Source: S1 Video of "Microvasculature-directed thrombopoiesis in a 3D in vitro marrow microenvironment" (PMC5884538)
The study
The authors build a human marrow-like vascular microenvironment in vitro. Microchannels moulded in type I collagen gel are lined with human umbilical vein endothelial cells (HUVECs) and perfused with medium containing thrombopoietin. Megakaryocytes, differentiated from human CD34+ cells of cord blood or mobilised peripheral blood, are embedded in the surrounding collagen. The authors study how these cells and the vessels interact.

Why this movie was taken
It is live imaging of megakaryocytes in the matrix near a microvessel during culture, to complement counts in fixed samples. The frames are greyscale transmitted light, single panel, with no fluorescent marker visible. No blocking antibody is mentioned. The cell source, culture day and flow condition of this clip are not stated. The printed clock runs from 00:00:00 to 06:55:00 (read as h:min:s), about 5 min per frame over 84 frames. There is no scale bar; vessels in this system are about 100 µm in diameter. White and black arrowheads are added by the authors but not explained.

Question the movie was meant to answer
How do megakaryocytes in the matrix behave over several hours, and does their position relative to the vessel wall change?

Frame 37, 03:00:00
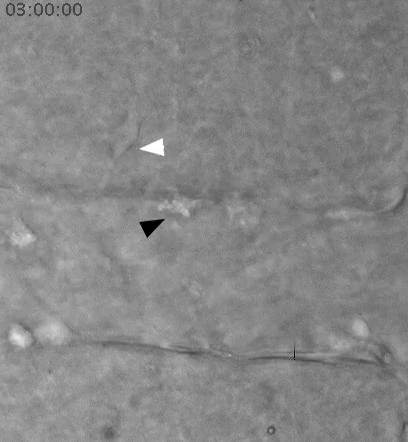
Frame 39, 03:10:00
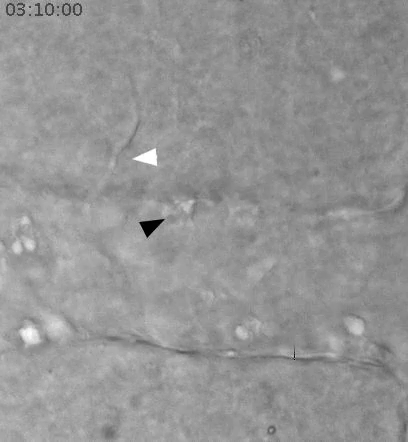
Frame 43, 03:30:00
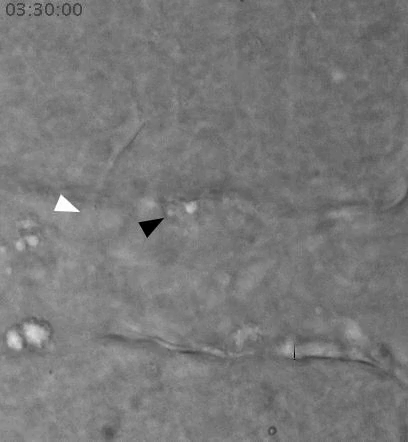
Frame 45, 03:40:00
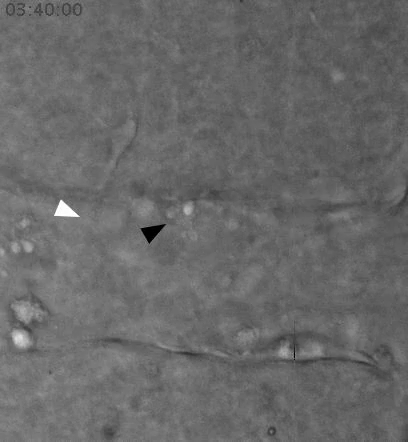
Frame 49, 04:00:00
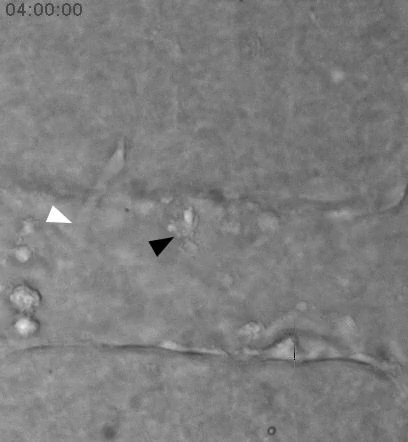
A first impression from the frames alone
The cell turns by roughly a right angle at the wall line, bending its body around the corner. Seen: in the matrix (03:00-04:20) the process and body slant one way toward the wall. Just inside the vessel outline the front points about 90 degrees away from that path, while the rear still lies on the old axis (04:35-04:40). The body is bent until the rear releases (04:55) and then straightens along the new axis. The notes record the bend but not what a turn at this exact line implies. Inference: the cell changes substrate there, from collagen fibres to a sheet such as luminal HUVECs, the basement membrane or the gel-endothelium interface. A cell gliding over the tube inside uniform gel has no obvious reason to turn at the wall line, so the turn weakly favours real engagement with the vessel. It does not show which face of the endothelium is used.

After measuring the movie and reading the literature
Migrating megakaryocyte bends inside vessel outline, not at wall
In one film, one platelet-forming cell crosses the edge of a lab-grown vessel without turning and then bends by about 75 degrees roughly a third of the way across, for a cause that the film cannot show.

A spindle-shaped cell, called a megakaryocyte by the authors, leaves the collagen and passes under, over or through the side wall of an engineered vessel. The first reader saw it turn by about a right angle at the wall line and took this as weak evidence that it switched from collagen to the endothelial sheet. The tests this needs (labels, z-stacks, many cells, cell-free channels) cannot be run here.

The turn is real, in one cell. Tracing its dark edge gives a bend of 80 degrees at 04:25, 73 at 04:35, 44 at 04:45 and about zero at 05:15. The field is stable to under a pixel.

The place is not the wall line. The process crosses it on its old axis, and the vertex sits 50-56 pixels inside, about a third of the projected width. The argument from a turn at that exact line fails for this cell. It also bends in the opposite sense by 25-32 degrees in the matrix, so bending is not unique to the vessel, though the inside bend is larger.

S3 shows the same field, clock and cell at another focal plane: a useful second plane, not a second cell. The three movies hold two independent marked cells. The other, in S2, bends into an L at the wall on its outer side before entering (rough trace). It fits the first reader's idea better.

What turned the S1 cell? Early on, the patch it later occupies held an oblique edge in both planes at 33-40 degrees, near its final axis of 41, and only 1 of 12 non-overlapping patches per plane matched as well. But the edge drifted, and in both planes it fell below my criterion just before the cell arrived. Following an endothelial border is therefore only my leading guess, at about 35%. A rounded bright body appears in the crook of the bend at frames 49-57 and is gone by 60. It may be an obstacle, a bulge raised by the cell, or something at another depth. Staying in gel over or under the flattened tube (Fig 2B) is not excluded either: the two planes show no large depth jump but do not identify a face.

The paper reports migration to the wall and entry; I found no turn or guidance in the passages read or in Figs 1-5. Following HUVEC borders is known for monocytes and neutrophils, turning round obstacles under endothelium for neutrophils, and crawling along endothelium after arriving from gel for cancer cells. At most this is one unlabelled megakaryocyte example of familiar behaviour.

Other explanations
1. Steering round, or a bulge raised by, a rounded body in the crook of the bend: about 25%. For: a bright disc at (115,220) is 14.4 and 16.0 grey levels above its surround in S1 and 12.7 and 12.5 in S3 at frames 51 and 53 (null SD 2.3-3.1), 8-9 at 55-57, and gone by 60, as the bend opens out. Against: it is bright in both planes whereas the cell is bright in one and dark in the other, so it may lie at another depth or be an optical effect of the cell; the site was chosen after seeing it, and the null uses 9 discs.
2. Cell stays in gel over or under the flattened tube and follows collagen or turns spontaneously: about 25%. For: it also bends 25-32 degrees in the matrix; tubes are flattened in cross-section (Fig 2B). Against: lumen-side particles share its bright/dark sign across planes, a weak hint only.
3. Substrate change exactly at the wall line (first reader): about 10% for this cell. Against: undeflected crossing and vertex a third of the width inside. The S2 cell fits better.
4. Artefact (drift, splice, arrowhead): under 2%; drift under 1 px, seen in two planes. The remainder is unassigned.

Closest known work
Nearest: PMC12091226 (opened): human monocytes and neutrophils migrate along HUVEC cell-cell boundaries. Same: following an endothelial feature. Differs: leukocytes on a flat static monolayer. What would be left as new is only the cell type and arrival from gel, in 1 unlabelled cell.
PMC8167051 (opened): neutrophils under endothelium deform round focal adhesions and make >90 degree turns, more often basally than apically. Same: turning round obstacles. Differs: cell type, scale, direction of travel.
PMC8331046 (opened): cancer cells in gel move to HUVEC networks, crawl along, penetrate and exit. Differs: cell type, no lumen.
PMC9715433 (opened): lymphocytes crawl in a perivascular channel between two crossings.
PMC6211653 (opened): mouse megakaryocytes enter sinusoids mainly as large protrusions; no path change in the passages read.
PMC5527048 (opened): megakaryocytes in mouse marrow are essentially sessile, limiting relevance in vivo.
PMC5884538 (opened; source): entry and abluminal-to-luminal stages, no turn or guidance found.
PMC5810271, PMC8063926, PMC12507435, PMC9012751: search openings only, not opened.

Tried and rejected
Drift as cause: rejected. S3 as an independent repeat: rejected, same field. Automated registration of S3 to S1 correlated poorly (0.29-0.36), so the fixed camera tick and shared features set the offset (15, -17 px). Persistence of the prior edge up to arrival: failed. Depth from contrast sign: inconclusive. Structure-tensor values after frame 70 discarded, white arrowhead in the patch. Rear headings from hand-read points too noisy for an angle. First run of the rounded-body test crashed in a check and was repeated in a check. Turn-versus-distance statistics: impossible with two cells.

